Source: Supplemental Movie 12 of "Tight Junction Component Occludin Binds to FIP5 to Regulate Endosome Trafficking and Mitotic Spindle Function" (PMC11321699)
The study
The authors examine what OCLN and FIP5 do in mouse mammary epithelium, using mammary glands and the mouse mammary epithelial cell line HC11, including live imaging of cells going through mitosis.

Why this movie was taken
It compares OCLN in cells with normal or reduced Fip5. Left, a cell with scrambled control shRNA (shScrb); right, a cell with Fip5 shRNA (shFip5; the paper reports about 40% lower Fip5 mRNA). Red is most likely mCherry-tagged OCLN, and white is most likely chromosomes (H2B-eGFP); the caption does not state the colours. No centrosome or spindle marker is identified for this movie. The printed clock runs from 00:00:00 to 00:30:00, read as hours:minutes:seconds, with about 11 distinct time points (roughly every 3 min). The left panel is black in the last frame, without explanation. No scale is given.

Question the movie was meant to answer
Where is the OCLN signal in a dividing cell over time, and is its distribution or movement the same or different when Fip5 is reduced?

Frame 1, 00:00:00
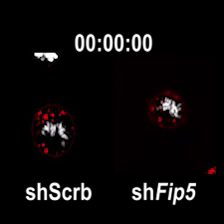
Two mouse mammary epithelial cells, probably HC11, are in early mitosis, with their chromosomes condensed and being gathered toward the cell middle but not yet separated. Occludin is a four-pass membrane protein best known from tight junctions. Like other membrane proteins, it can be internalised and carried in vesicles. In other cells, RAB11 and its adaptor FIP5 direct recycling endosomes along microtubules, and in mitosis endosomes can gather near the spindle poles. The experiment asks whether the movement of occludin in a dividing cell depends on FIP5, which is reduced here rather than absent.

In both cells the likely H2B signal forms a ragged band with projecting chromosome arms, fitting late prometaphase or a metaphase plate still tightening. The likely mCherry-OCLN signal marks a faint rim at the rounded cell surface and brighter cytoplasmic puncta, probably vesicles or endosome clusters. In the control, these puncta lie on both sides of the chromosomes, with more on one side, perhaps toward the future poles, although no spindle marker confirms this. The Fip5-depleted cell has only about half as much bright occludin signal, but its puncta sit no closer to the surface than the free space allows; in both cells a little under half of the bright signal lies in the outermost zone. Altered trafficking could lower the number of bright puncta, but a different expression level, focal plane or display setting could too, so one time point cannot establish an effect.

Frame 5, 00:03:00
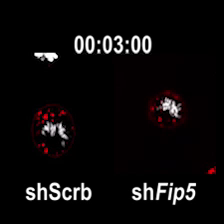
Neither cell has visibly changed. The chromosomes of both are still unseparated, and the likely occludin puncta and faint cell-surface rim keep the same positions and brightness beside them. This match is too exact to be read as a biological pause. In other mitotic mammalian cells, chromosomes shift and oscillate within a minute or so even when held at metaphase, and endosomes usually jiggle or travel within seconds. Here even the projecting chromosome arms and the smallest puncta coincide in both cells, so the same image was probably shown again while the clock advanced.

This interval therefore cannot show that occludin vesicles are tethered, that mitosis is delayed, or that reduced FIP5 slows transport. The difference in puncta between the two cells remains a single observation, not one confirmed at a second time point.

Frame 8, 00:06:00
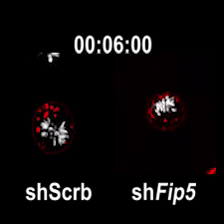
The chromosomes in both cells are being rearranged by the spindle, with no clear segregation yet. In the control, the band has opened into two clumps with small pieces between them. Many arms point outward rather than trailing toward the middle, so this looks more like chromosomes ringed around the spindle, or a tilted plate, than anaphase. In the Fip5-depleted cell, the chromosomes form a more compact block whose slope has reversed, by about 60 degrees, so the spindle has probably rotated or tilted.

The control's occludin puncta now lie mostly on one side, while the bright ones across the chromosomes have faded or left the focal plane. They could be moving along microtubules toward a spindle pole, but individual vesicles cannot be followed across three minutes. The Fip5-depleted cell now shows more puncta, with nearly twice the bright signal it had at first, mainly beside the chromosomes and near the surface. This weakens the impression that it has few. Its off-centre chromosomes leave much of the free cytoplasm next to the surface, and its puncta are spread about as that space allows, with half in the outermost zone. The control keeps somewhat more of its bright occludin in the interior. Reduced FIP5 clearly does not immobilise all occludin, although cell rotation may account for some of this redistribution.

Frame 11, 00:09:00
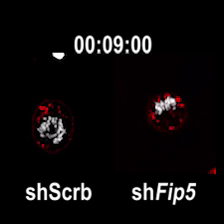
The control cell's chromosomes now encircle a clear centre, probably because the spindle is just starting to bow the two sister sets apart. The ring could instead be a tilted plate, but an early rosette is unlikely, because in other cells the rosette precedes chromosome alignment (PMC5832872) and this cell already had a gathered band. In two companion recordings of dividing cells from this study, a similar ring appears between a gathered plate and separating sets. In one of them, the likely spindle microtubules cap opposite edges of the ring within the image plane, so this control spindle need not be seen end-on. The Fip5-depleted cell instead keeps a compact band with fewer projecting arms, fitting a side-on plate that is tightening. The band lies about a third of a cell radius off centre.

The control's occludin puncta have partly merged into a cluster beside the ring, with dimmer ones scattered around it. Vesicles may be gathering or fusing, or simply overlapping. A nearby spindle pole remains possible, although none is marked. The Fip5-depleted cell has gained bright puncta, concentrated near one end of the plate and also present across the cell, so its occludin still redistributes. About half of its bright signal lies in the outermost zone, as its free space would predict, against about a third in the control. The two cells may already differ in mitotic stage, so this contrast cannot be credited to FIP5.

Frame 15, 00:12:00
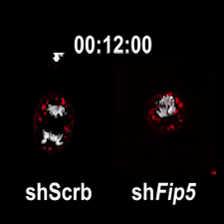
The control cell has entered anaphase. Its sister chromatids form two well-separated sets, with arms trailing into a clear midzone, so cohesin has presumably been cleaved and the spindle is pulling the sets poleward. The cell has lengthened along the same axis, and no cleavage furrow is visible yet. Separation this wide fits anaphase having started soon after, or just before, the ring seen at 00:09:00.

The control's large occludin cluster has given way to smaller puncta. About 60% of the bright signal lies behind and beside one chromosome set and little accompanies the other. The rest follows the flanks at midzone level, leaving the central midzone dark. Vesicles may be dispersing or being shared unevenly between the future daughters, although some may have changed focal plane.

The Fip5-depleted cell's chromosomes have fanned into finger-like arms around a small gap, either early anaphase seen obliquely or a tilted plate. Its occludin puncta are brightest beside the chromosomes, with others spread through the cytoplasm, and they no longer favour the surface more than the control's do. Because the control is now clearly in anaphase, the cells may differ in mitotic stage as well as FIP5 level.

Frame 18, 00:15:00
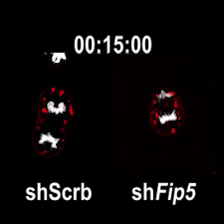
The control cell has begun cytokinesis. Its surface is pinched in slightly between the chromosome sets, presumably by an actomyosin ring at the midzone, and each compact set now curves around its probable spindle pole, as in late anaphase. Occludin puncta lie behind and beside one set and sparsely along the furrowing sides. The other daughter-to-be holds less than a third of the signal, so vesicle sharing looks uneven in this plane.

The Fip5-depleted cell is now clearly in anaphase, with two sets across a mostly clear midzone, an elongated cell body and no furrow yet. This supports reading its fanned chromosomes at 00:12:00 as early anaphase seen obliquely. One set is dimmer and lies close to the cell end, so the spindle is probably still off-centre or tilted.

This cell resembles the control about three minutes earlier, a fairer comparison. Both carry puncta along the flanks, but the depleted cell has about 40% of its bright occludin at midzone level and 15% behind the sets, against about 30% and 40% in the control at 00:12:00. A faint occludin spot also sits in its central midzone, where the control showed none. Reduced FIP5 may leave occludin less concentrated near the poles, but one set has almost no space behind it; chromosome separation itself proceeds.

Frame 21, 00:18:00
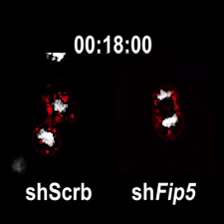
The control cell has driven its furrow in to a narrow neck, about a third as wide as the two rounded daughters it joins, and both chromatid sets have become compact, as in telophase. Occludin puncta are now plentiful around one daughter's chromosomes, and some lie on both sides of the neck, joined by a streak of signal running into it. In other epithelial cells, RAB11-FIP5 endosomes travel along central-spindle microtubules toward the midbody region (PMC4976216), so occludin vesicles may be doing likewise, but signal in the narrowed membrane could look the same. The cell's total occludin signal is about half as bright again as three minutes earlier, too fast for new synthesis to be a likely cause. The puncta-rich daughter also has dimmer chromosomes and has lost its clear rim, so it probably lies at a different depth, making the uneven sharing uncertain.

The Fip5-depleted cell is in later anaphase, its sets slightly farther apart and more compact, still without a clear furrow. Its occludin forms a chain along one flank, with sparser puncta opposite, few behind either set and only a faint haze in the central midzone. This flank arrangement repeats that of 00:15:00, but the cell has not reached the control's neck stage, so occludin near the division site cannot yet be compared.

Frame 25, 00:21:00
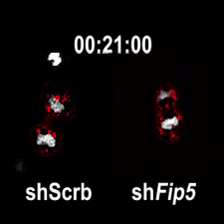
The Fip5-depleted cell has now begun cytokinesis, its sides pinching in between the chromosome sets, presumably through the same actomyosin ring. Reduced FIP5 therefore does not block the start of furrowing here. The furrow appeared about six minutes after clear anaphase, against three in the control, but coarse sampling, tilt and one cell per condition make that weak evidence of delay. Its occludin has redistributed from the flank chain into a cluster beside the dimmer set and puncta around the other set, including behind it. A distinct spot has also brightened in the central midzone, where only faint signal lay before. Occludin can therefore reach the area between the sets when FIP5 is reduced, though nothing here shows how it gets there.

In the control, the neck has narrowed further and the streak into it has faded to a dim haze, so that signal was transient or left focus. Bright puncta now sit close to both chromosome sets, on the neck-facing side in one daughter and more on the far side in the other. Vesicles may be regrouping around the re-forming nuclei, without one shared polar position.

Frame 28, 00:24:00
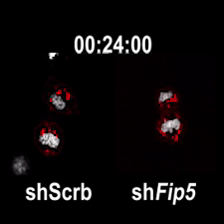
The Fip5-depleted cell has deepened its furrow only modestly: the waist is still about two thirds as wide as its daughters, whereas the control's had shrunk to about a third by 00:18:00, three minutes after its furrow appeared. Ingression therefore looks slower after depletion, although haze or tilt could make the waist seem wider. The waist carries a diffuse occludin haze, without the control's bright streak, and the midzone spot is no longer distinct. Because this furrow is shallower, the cells are not yet at the same stage, so the missing streak says little about delivery to the division site.

Occludin still clusters near the chromosomes after depletion, in an elongated patch on the sister-facing side of one set and along the flanks and far side of the other. The control keeps the same mismatch between its daughters, one with nearly all its bright occludin on the far side and the other mainly facing its sister, so clustering near the nuclei does not separate the conditions. In other cells, centrosomes carrying RAB11 endosomes turn toward the cytokinetic bridge, often one before the other (PMC8933627), which could produce such a mismatch, but no centrosome is marked here.

The control's neck haze has almost gone. One daughter's outline looks angular and faint, either a shape change or a section at a different depth. Its chromatin is dimmer but no smoother, so nuclear re-formation cannot be claimed. Whether the daughters have separated cannot be told without a midbody or membrane marker.

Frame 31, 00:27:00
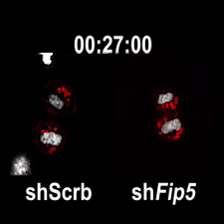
The control daughters are in late telophase and are regrouping their occludin vesicles. In one, the scattered puncta have gathered into an arc off one side of the chromatin, almost all away from its sister, perhaps a recycling compartment re-forming near the centrosome, although no marker shows that pole. The other daughter keeps puncta facing its sister, plus a small cluster on the far side. The first daughter's surface rim is rounded and its chromatin still compact; a focus change, suggested by brighter neighbouring nuclei, may contribute to the altered outline.

The Fip5-depleted daughters remain broadly joined, with a waist no narrower than three minutes ago, compact chromatin and only an occludin haze between them. In one, the patch has broken into separate puncta facing its sister; in the other, puncta lie at opposite ends of the chromatin, with more than half of the bright signal on the far side. Occludin therefore still rearranges with reduced FIP5, and far-side clustering is present in one daughter of each pair. The control's arc is tighter, but this single difference is weak evidence of misdirected transport.

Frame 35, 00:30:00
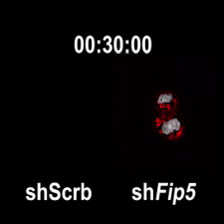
The Fip5-depleted daughters remain in telophase, with chromatin still compact, and are still drawing their occludin vesicles into fewer groups. In one daughter, the separate puncta have condensed into a short patch beside the chromatin, facing its sister, with little left on the flank. The other keeps clusters at opposite ends of its chromatin, the sister-facing one now more compact. Vesicles may be clustering or fusing, though a small focus shift could also merge or hide them. The waist between the daughters is still about three quarters of their width, so the furrow has not visibly narrowed since 00:24:00. A slightly brighter occludin haze with a faint strand crosses it, and abscission cannot be judged.

The control has no image here, so this says nothing about its cells. Counting from clear anaphase, the nearest match is the control at 00:27:00, when its daughters were already joined by no visible signal and one had gathered its puncta on the far side. Across the movie, reduced FIP5 left occludin mobile and chromosome separation proceeding. Less occludin behind the separating sets and a slower, shallower furrow are suggestive differences, but one tilted cell per condition cannot establish them.

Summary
In dividing epithelial cells, the spindle separates chromosomes while membrane proteins such as occludin are partly held in vesicles, which RAB11-FIP5 may move along microtubules. Both cells began with condensed, unseparated chromosomes (00:00:00); the 00:03:00 image was a repeat. Through 00:09:00 the chromosomes rearranged, the control's into a ring that probably marked the start of anaphase. Likely occludin marked a faint surface rim and bright puncta. Control puncta clustered on one side of the chromosomes; Fip5-depleted puncta started dimmer and spread as the free space allowed.

The control was in clear anaphase at 00:12:00, furrowing at 00:15:00 and narrowed at 00:18:00 to a neck about a third of its daughters' width, with an occludin streak. The Fip5-depleted cell reached clear anaphase at 00:15:00 and began furrowing at 00:21:00, but its waist stayed about two thirds to three quarters of its daughters' width through 00:30:00. It carried a midzone spot and haze rather than a bright streak. In telophase, occludin gathered near the chromatin in both, facing the sister in one daughter and largely on the far side in the other. Depleted daughters were still regrouping occludin at 00:30:00, when no control image remained.

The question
Partly. In the control, occludin lies at the surface and in puncta, clustered to one side of the chromosomes (00:06:00–00:09:00), largely behind and beside one separating set (00:12:00–00:15:00), briefly in the neck (00:18:00), then near the chromatin (00:21:00–00:27:00). With reduced Fip5, puncta are not clearly more peripheral overall: they match the free space, while the control's are more interior only at 00:06:00–00:09:00. In early anaphase less bright occludin lies behind the sets (about 15% against 40%) and more at midzone level. No bright neck streak forms, but neither does a neck as narrow as the control's. Occludin still redistributes and clusters later. The distribution therefore looks somewhat different, but movement cannot be compared because vesicles cannot be followed across three minutes. One cell per condition, tilt, partial knockdown and no pole marker prevent attribution to FIP5.

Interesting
1. Occludin puncta gather on the sister-facing side of telophase chromatin in one daughter of each pair (00:24:00). Vesicles may follow midzone microtubules, or centrosomes carrying RAB11 endosomes may turn toward the bridge, one before the other, as in HeLa and zebrafish cells (PMC8933627). I am fairly sure of the position, unsure of the cause. Test with centrosome, tubulin and RAB11 markers, fast imaging and complete FIP5 loss.

2. Control occludin looked unequally shared, with two to two and a half times more in one daughter at 00:12:00–00:18:00, but the two were about equal by 00:24:00–00:27:00. A depth difference is therefore the likelier cause, though vesicles could be shared late. Confidence is low. Test by measuring occludin in whole-cell volumes of many sister pairs.

3. The depleted cell's chromosomes sat about a third of a radius off-centre at 00:09:00, and one daughter's section was only about two thirds of the other's at 00:24:00–00:30:00 (control about 90%). Its furrow also stayed shallow. The spindle may have been displaced, giving unequal division and slow ingression, though tilt could mimic both, and an off-centre plate also occurs in a control cell of a companion recording. Confidence is low. Test with spindle-pole and membrane markers in three dimensions, including FIP5 rescue.

